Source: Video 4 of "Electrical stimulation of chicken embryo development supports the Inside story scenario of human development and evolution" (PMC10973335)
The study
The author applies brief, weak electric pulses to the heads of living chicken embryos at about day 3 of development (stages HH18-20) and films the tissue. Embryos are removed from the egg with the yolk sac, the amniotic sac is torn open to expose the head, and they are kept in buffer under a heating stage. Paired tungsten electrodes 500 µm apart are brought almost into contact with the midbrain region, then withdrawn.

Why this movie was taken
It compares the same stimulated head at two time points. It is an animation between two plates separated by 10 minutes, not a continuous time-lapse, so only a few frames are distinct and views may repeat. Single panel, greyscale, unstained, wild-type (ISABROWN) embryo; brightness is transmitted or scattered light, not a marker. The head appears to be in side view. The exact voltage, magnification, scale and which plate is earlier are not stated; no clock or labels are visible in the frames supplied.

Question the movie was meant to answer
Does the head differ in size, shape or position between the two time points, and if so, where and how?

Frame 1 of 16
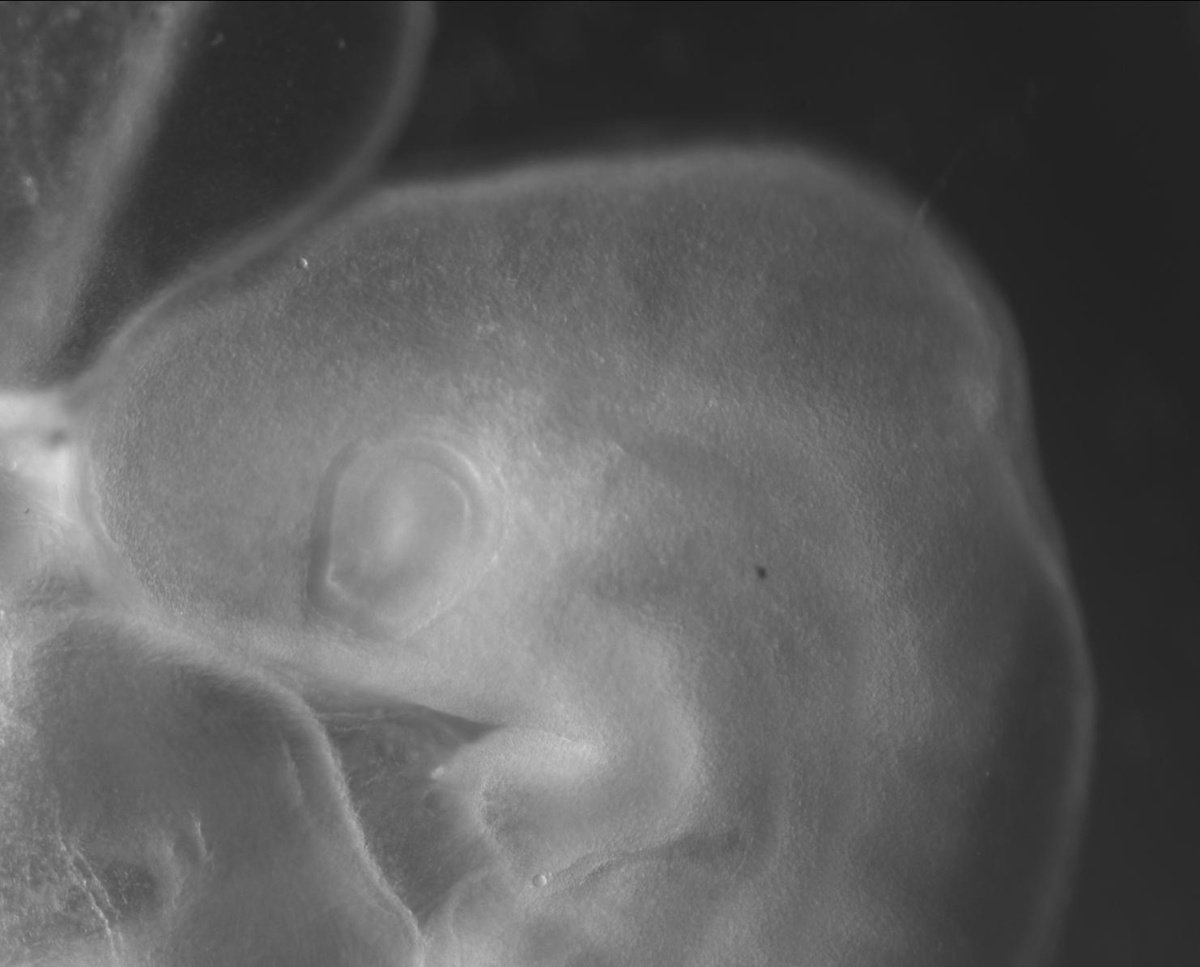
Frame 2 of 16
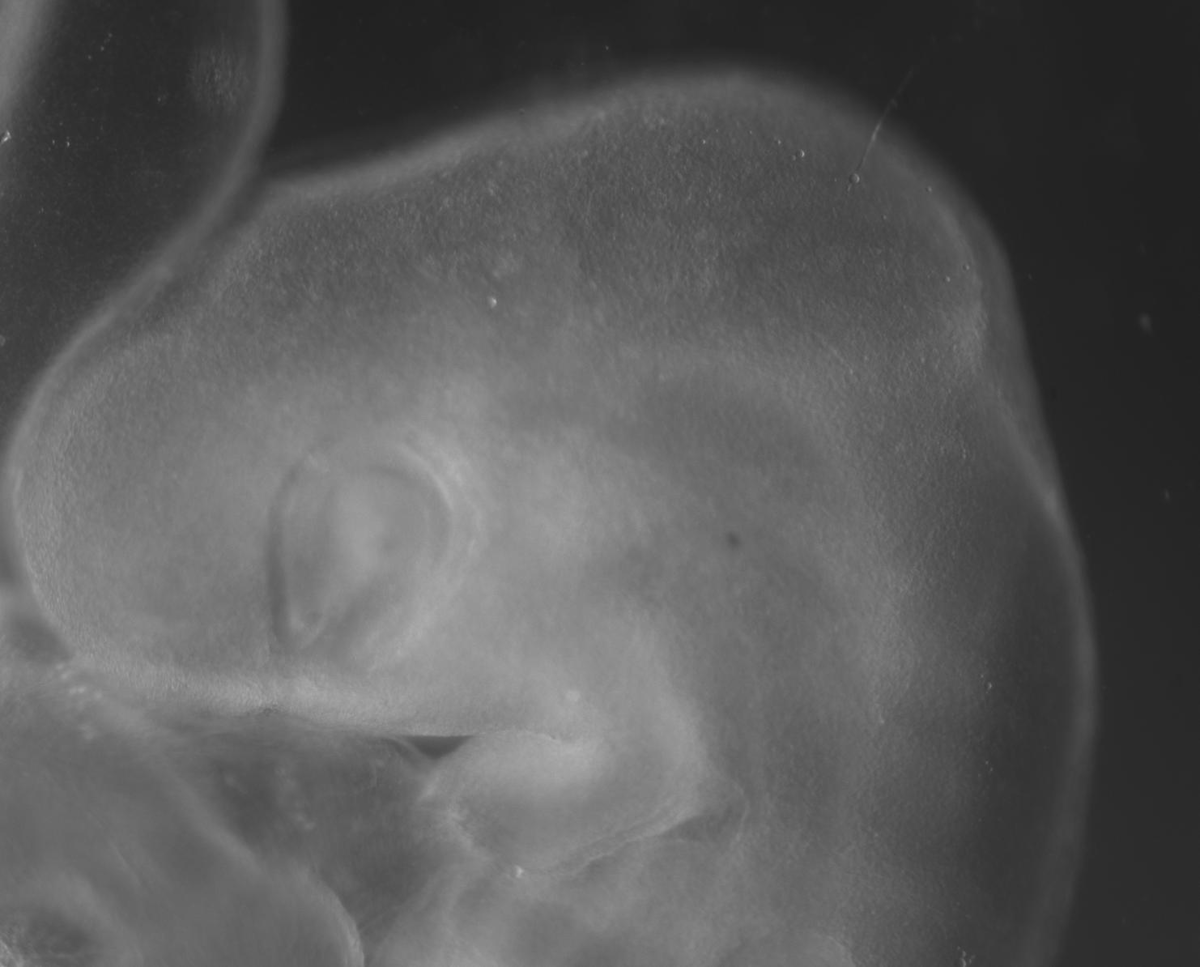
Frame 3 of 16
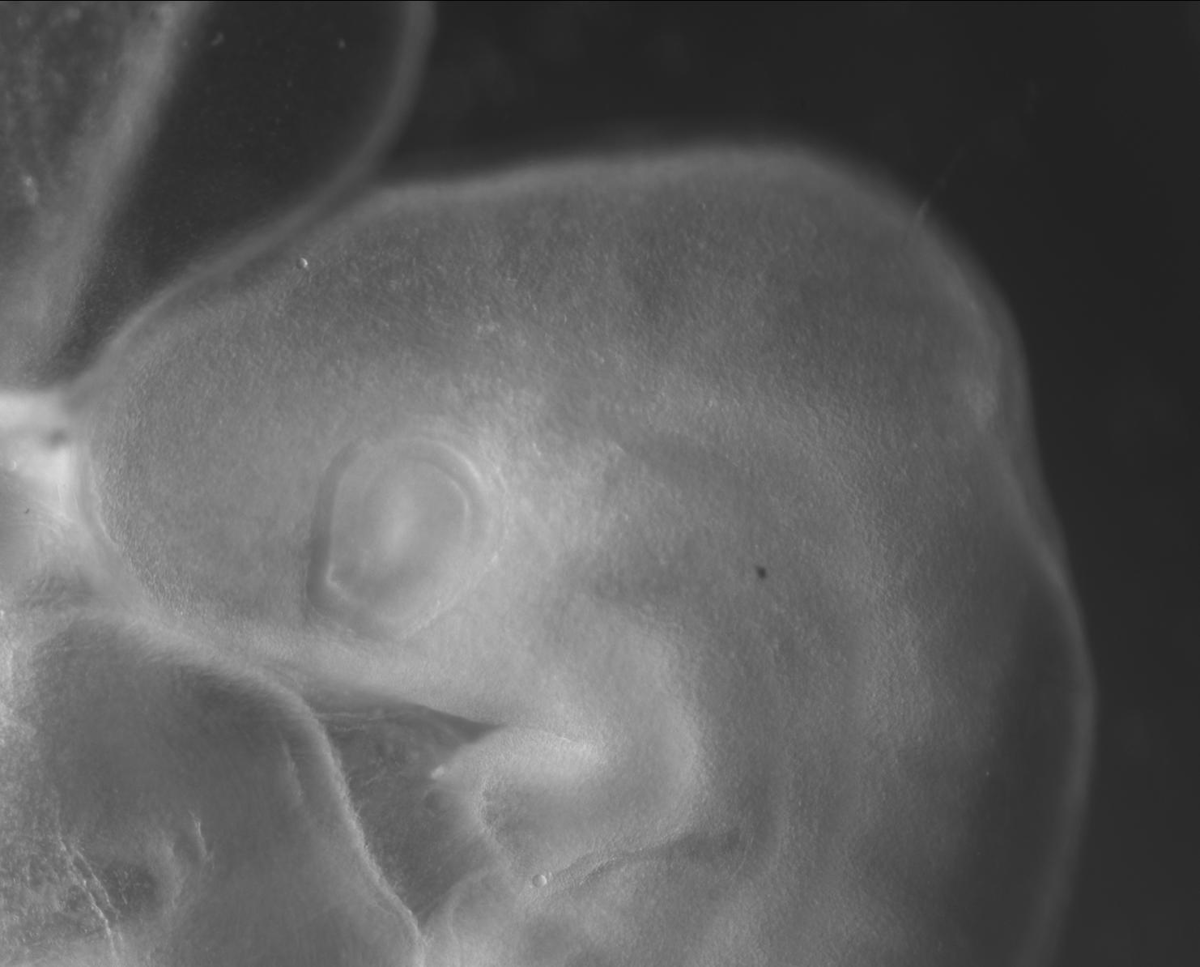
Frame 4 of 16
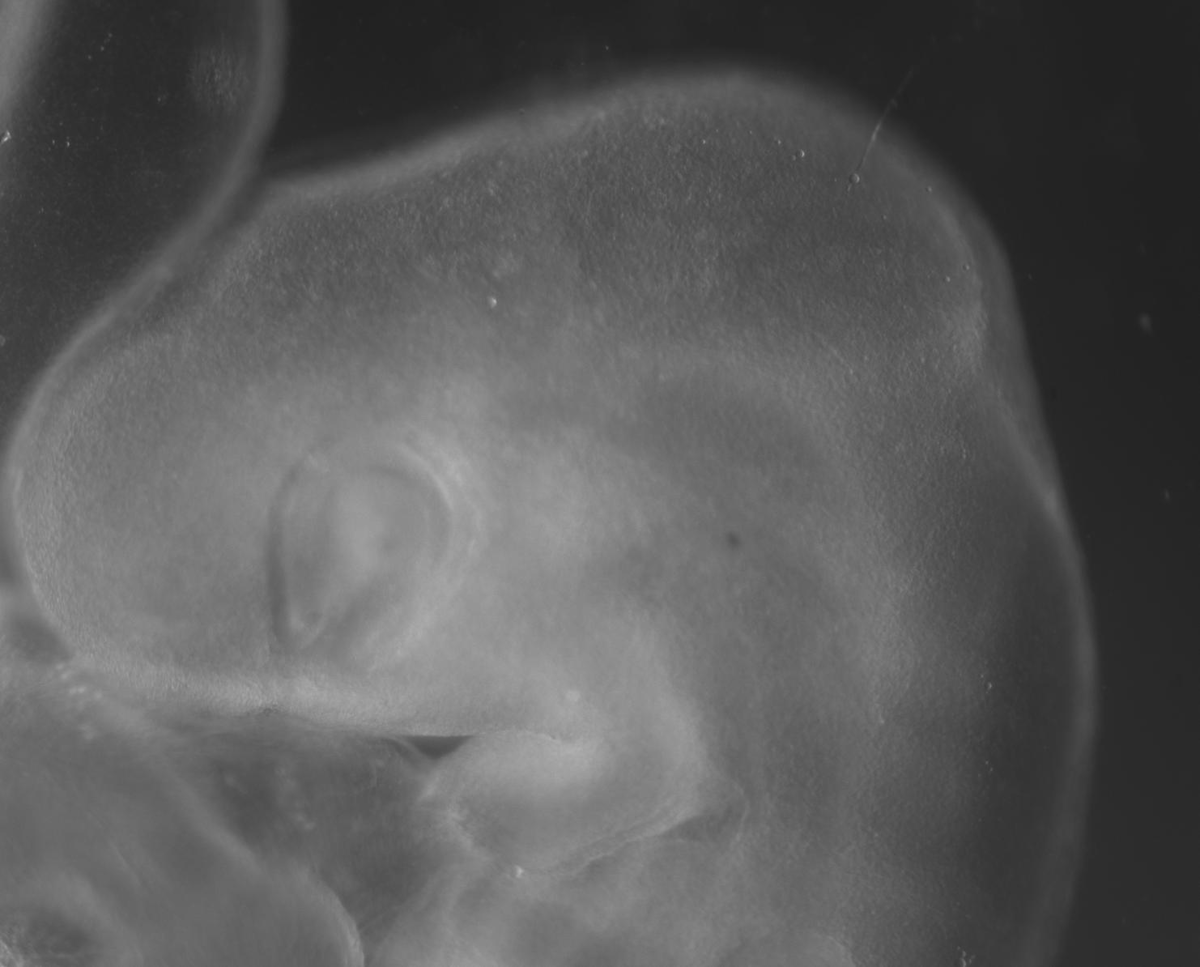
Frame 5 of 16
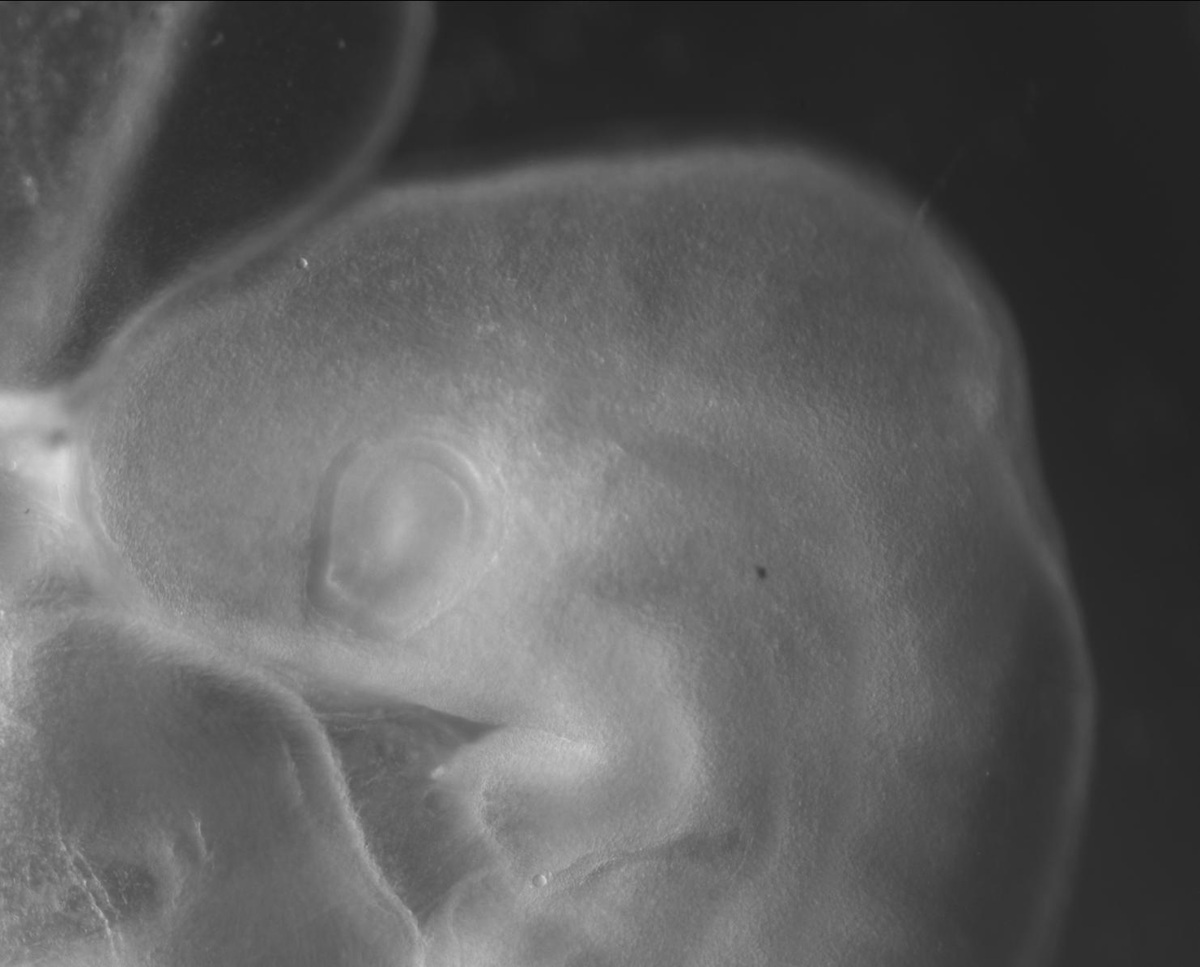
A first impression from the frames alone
The front of the brain tube changes size and tilt while the hindbrain contour and mandibular arch stay in place. Seen: in frame 2 the midbrain roof is higher and the forebrain reaches farther forward, while the outer hindbrain contour and mandibular arch nearly coincide with frame 1. Earlier notes estimated the midbrain arch about a fifth higher and its base about a tenth longer, which in-plane rotation cannot produce. Known: the vesicles are fluid-filled and communicate, and the hindbrain roof is thin. Inference: the wall or fluid state of the front vesicles differs between plates. If fluid left the midbrain, the compliant hindbrain roof does not show it as an outward bulge, so it may go to the spinal canal, toward or away from the viewer, or nowhere (roll). Order and cause are not shown.

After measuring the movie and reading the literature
Chick head tips and its front brain changes size
Between two pictures of one stimulated chick embryo head the front brain differs in size and tilt, as the author already reports, and the hindbrain only looks still because its tissue slides along its own outline.

What is missing comes first. This movie is one embryo and one pair of pictures shown alternately. It has no depth, clock, sham or pressure record, so volume, time order and cause cannot be tested here.

In that one pair the front of the brain does differ. In frame 2 the midbrain roof stands about 70 pixels higher; its base is 12% longer, its arch 13% taller and its profile area 24% larger. The endpoints were placed by hand, one where a membrane meets the head. Region fits agree in part: the roof is best matched by 8.7 degrees of rotation and 10% enlargement, and the same method recovered a synthetic warp in 4 of 4 regions.

The other half of the observation fails. The hindbrain outline is a smooth edge, and tissue moves along it. The isthmus, outer hindbrain and inner hindbrain moved 66, 53 and 46 pixels, and no movement fits far worse in 3 of 3. The mandibular arch stays near its position but turns about 7 degrees. All 9 regions rotate the same way, most at the front. An overlapping outline therefore says nothing about hindbrain volume, and the argument about where fluid went loses its basis.

How much of the enlargement is brain size is uncertain. The eye enlarges as much as the roof, the mandible fits 5% or 9% larger depending on method, and the hindbrain scale is weakly determined. Focus also differs. Tilt or magnification may supply part of it; if the larger mandible value is a picture-wide effect, only about 3-4% linear change remains. Patch fits in Videos 3, 12 and 19 show rotation but no clear shrinkage (0 of 3), and some went against expectation: the Video 12 roof did not shrink and the Video 3 hindbrain patch shrank more than the midbrain. Those patches do not cover whole vesicles.

The source paper already reports this result. It says Video 4 shows brain shrinkage accompanying head rotation, counts 16 positive of 19 embryos, and maps contraction after removing rotation. It also reports the motion after handling or bleeding without stimulation. That frame 1 is later is inferred from the author's coupling. Imposed lumen pressure is separately known to inflate and deflate chick midbrain and hindbrain.

The finding restates the author's result and adds a misreading of a sliding edge. Three-dimensional volumes with sham electrodes would be needed to ask whether vesicles shrink unequally.

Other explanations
1. First reader's version: front vesicles change, hindbrain stays, so fluid must be elsewhere. FOR: outlines coincide from y=700 down. AGAINST: hindbrain and isthmus regions moved 46-66 px, 3 of 3, so outline overlap measures neither stillness nor volume. About 0.05.
2. Roll, yaw or refocusing gives most of the profile change. FOR: focus differs; eye outline changes shape; eye and mandible enlarge too; patch sizes hold near 1 in other movies. AGAINST: base and height grow by similar fractions, which one simple roll or yaw would not give. About 0.25 as main cause; likely as contributor; not excluded.
3. Magnification difference alone. FOR: 8 of 9 regions fit above 1. AGAINST: outer hindbrain 1.03 against roof 1.10, under-jaw 0.99, though hindbrain scale is weakly determined. About 0.05.
4. Cause other than direct tissue stimulation: handling, or blood pressure. FOR: the author reports retrograde motion without stimulation (Video 19) and after bleeding (Video 12, 5 of 5); I measured turning in both. AGAINST: nothing in this file tests it. A question of cause, compatible with any true size change; undecided.

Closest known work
PMC10973335 (source; opened in large part): nearest. Same movie, same shrinkage and rotation. Left as new: only a correction of the first reading, that the hindbrain outline looks still because tissue slides along it; this is a measurement note on 1 pair, not a biological finding.
PMC7618325 (opened, passages): raising or lowering lumen pressure inflates or deflates the HH16 chick brain, in midbrain and hindbrain. Same: brain size follows a live intervention. Different: needle and water column, younger stage, no electric pulse or head rotation described in the passages read.
PMC10903447 (abstract only): review of lumen pressure against wall mechanics.
PMC9674774 (title and opening only): nose morphogenesis; relevance not tested.

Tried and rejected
Grid template matching: many false matches; summarised per region it gave mandible scale 1.086 and hindbrain interior 0.995. Larger-region fits with a synthetic control were preferred, but the mandible result differs (1.05) and both are reported.
Stationary hindbrain: rejected in 3 of 3 regions.
Rotation without size change: fits worse for roof, eye and forebrain; hardly distinguishable for hindbrain, isthmus and mandible.
Surface bubbles as landmarks: not used, differ between plates.
Other movies, all patch results, rotation / scale: Video 3 f30-50 eye 12.5 / 1.02, midbrain 13.4 / 0.99, otic-hindbrain 4.9 / 0.97, neck 6.3 / 1.05; Video 19 f6-33 eye 7.5 / 1.01, brain edge 3.4 / 0.97, pharynx -3.1 / 0.99; Video 12 f8-18 eye 7.3 / 1.00, roof 8.6 / 1.01, f8-22 eye 12.6 / 1.00, brain 14.2 / 1.00; Video 10 f1-2 eye -2.0 / 1.04, roof -2.8 / 1.02, mandible 6.3 / 1.00. In Video 12 the roof does not shrink, against the expected shrinkage; in Video 3 otic-hindbrain shrinks more than midbrain, against a front-only change. Patches are small and do not measure whole vesicles.

